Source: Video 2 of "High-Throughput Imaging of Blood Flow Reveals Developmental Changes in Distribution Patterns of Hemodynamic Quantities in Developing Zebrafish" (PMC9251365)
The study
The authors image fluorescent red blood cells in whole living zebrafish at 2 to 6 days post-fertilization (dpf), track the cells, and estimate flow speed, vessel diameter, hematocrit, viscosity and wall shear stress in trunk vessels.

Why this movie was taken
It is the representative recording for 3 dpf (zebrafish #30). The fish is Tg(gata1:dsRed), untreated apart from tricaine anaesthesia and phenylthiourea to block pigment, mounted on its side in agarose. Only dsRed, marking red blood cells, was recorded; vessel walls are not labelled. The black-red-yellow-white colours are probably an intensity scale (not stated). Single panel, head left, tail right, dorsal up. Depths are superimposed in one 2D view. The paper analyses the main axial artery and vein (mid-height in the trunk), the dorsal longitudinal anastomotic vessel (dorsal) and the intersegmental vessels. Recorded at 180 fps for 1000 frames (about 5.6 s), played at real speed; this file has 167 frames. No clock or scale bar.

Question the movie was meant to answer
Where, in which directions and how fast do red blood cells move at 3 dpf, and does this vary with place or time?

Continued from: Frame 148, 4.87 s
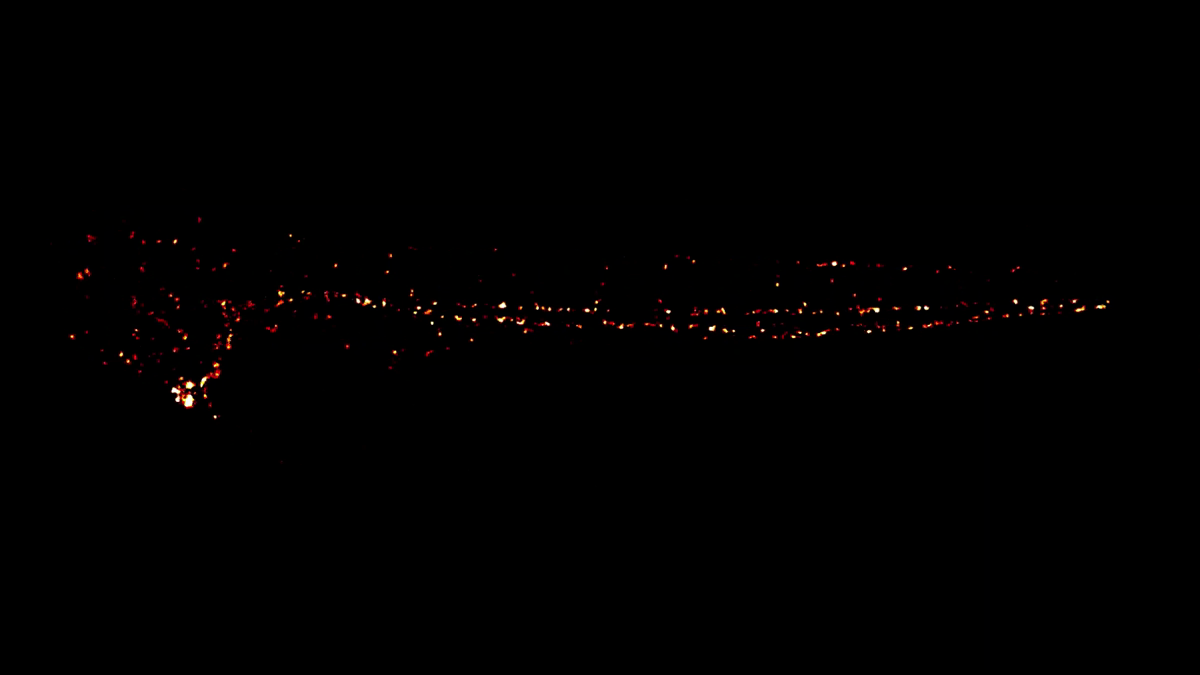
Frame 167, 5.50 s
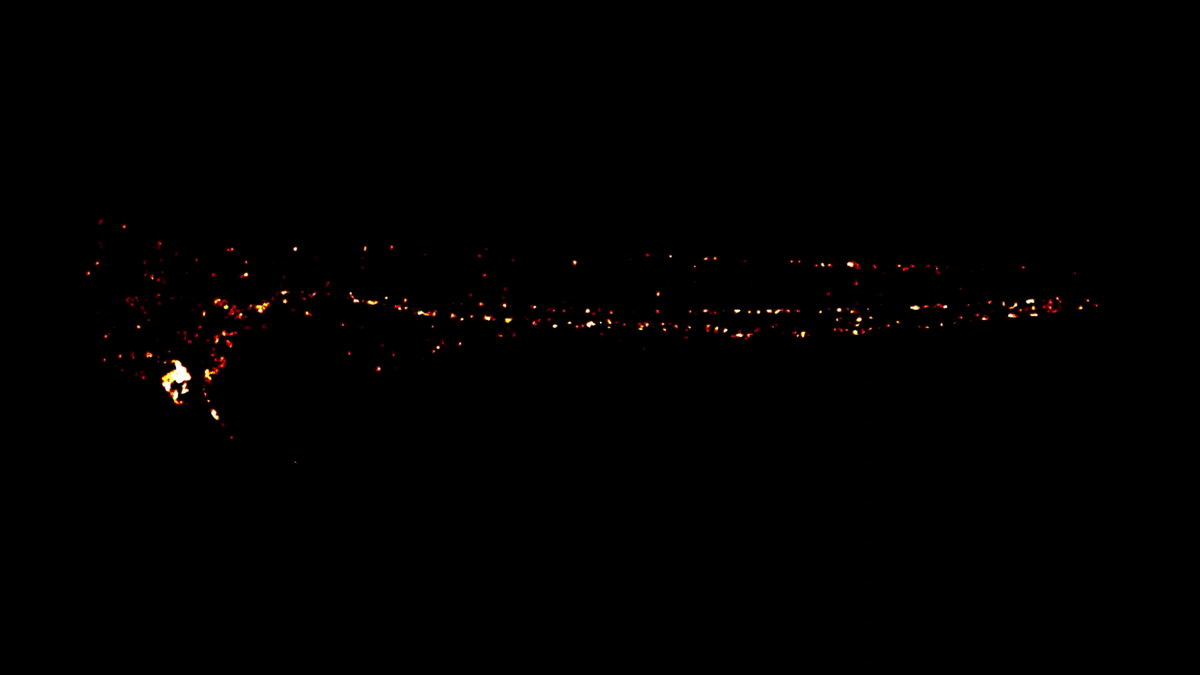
The circulation ends as it began: after about two more beats the heart still cycles at roughly 0.3 s, and the filled presumed ventricle of 5.20 s recurs at 5.50 s. Red cells leave headward as a streak at 5.23 s, have mostly dispersed by 5.30 s, gather at the inlet by 5.37 s, then expand headward and dorsally from 5.43 s.

The two inlet routes repeat. Ventral cells bunch and join the inlet cluster during ejection, and by 5.50 s a new bright ventral group has stalled while the ventricle fills, strengthening the view that atrial contraction holds back inflow along this route.

A bright mid-trunk venous group moves headward throughout the beat, with only modest speed changes. DLAV cells travel tailward in some stretches and headward in others, from about a seventh to a half of that pace.

Across the recording, aortic flow is tailward and strongly pulsatile, most of all anteriorly; venous return is smoother; and flow in the DLAV is slow, locally directed and still paced by the heart. Smoothing probably reflects wall compliance and small-vessel resistance, neither measured here.

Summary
At 3 dpf the larva runs a closed circuit in which the heart drives red cells tailward through the aorta and veins return them headward. The first beat shows the working sequence: red cells fill the presumed ventricle by 0.07 s, leave headward through the pharyngeal region from about 0.13 s, and gather again at the inlet by 0.23 s. About 20 regular bursts refine the earlier 0.3 s estimate to 0.287 s per beat, or 209 per minute. Signal peaks near the inlet first and farther dorsally about 0.1 s later, which supports filling from atrium to ventricle.

Each ejection speeds up the aorta, especially anteriorly, and flow there then fades to a crawl before the next beat (0.99–1.19 s). Venous cells move more evenly. DLAV cells are slow, but they too speed up with each pulse. The pattern persists to 5.50 s without slowing or pooling. Vessel and chamber identities are inferred from position and flow, because walls are unlabelled.

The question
The movie answers this partly: direction is clear, but speed is only relative. Red cells run tailward in the dorsal file, the aorta, and headward in the ventral file, the vein. Intersegmental cells both climb and descend. DLAV cells go tailward in some stretches and headward in others.

Speed varies with place and time. During a pulse, anterior aortic cells move about four to five times as fast as mid-trunk venous cells; the peak is about a third as high near the tail and arrives roughly 0.03 s later. Before the next pulse the aorta falls below the mid-trunk venous pace. Venous speed varies by roughly a fifth around its mean, crests about 0.06 s after the mid-trunk aorta, and is almost twice as high in the trunk as in the tail. DLAV cells average about a fifth of mid-trunk venous speed but roughly double their pace after each ejection. Neither aortic nor venous speed drifts across the recording. Without a scale bar, absolute speeds cannot be given, and the fastest anterior cells may be mismatched between frames.

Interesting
Red cells in the file ventral to the inlet stop and go: they stall, or even slip back very slightly, while the ventricle fills (3.74–3.81, 5.50 s) and enter during ejection. In the common cardinal vein, cells only slow. Atrial contraction probably holds back inflow. I am fairly sure of the timing and moderately sure of the cause; small movements of the inlet itself could mimic the slip. Imaging a myocardial reporter together with red cells, then slowing the atrium, would test it.

The filled heart often shows a cell-poor centre (0.07, 2.05, 5.50 s), which recurs in the same place when all beats are averaged. Red cells could be skirting the lumen centre, or two chambers could be overlapping in projection. I have low confidence, because background processing could also produce it. Raw images and light-sheet imaging with labelled endocardium would separate these.

DLAV direction switches from one stretch to the next, and the switches match the intersegmental vessels: cells spread both ways from a mid-trunk vessel in which cells climb and converge on ones in which they descend. This fits pressure falling from artery through arterial intersegmental vessel and DLAV to venous intersegmental vessel, as modelled for the zebrafish trunk [PMC10721208]. Confidence is moderate, since left and right vessels overlap in this view. Mapping DLAV direction against vessel identity in many fish with labelled endothelium would test it.

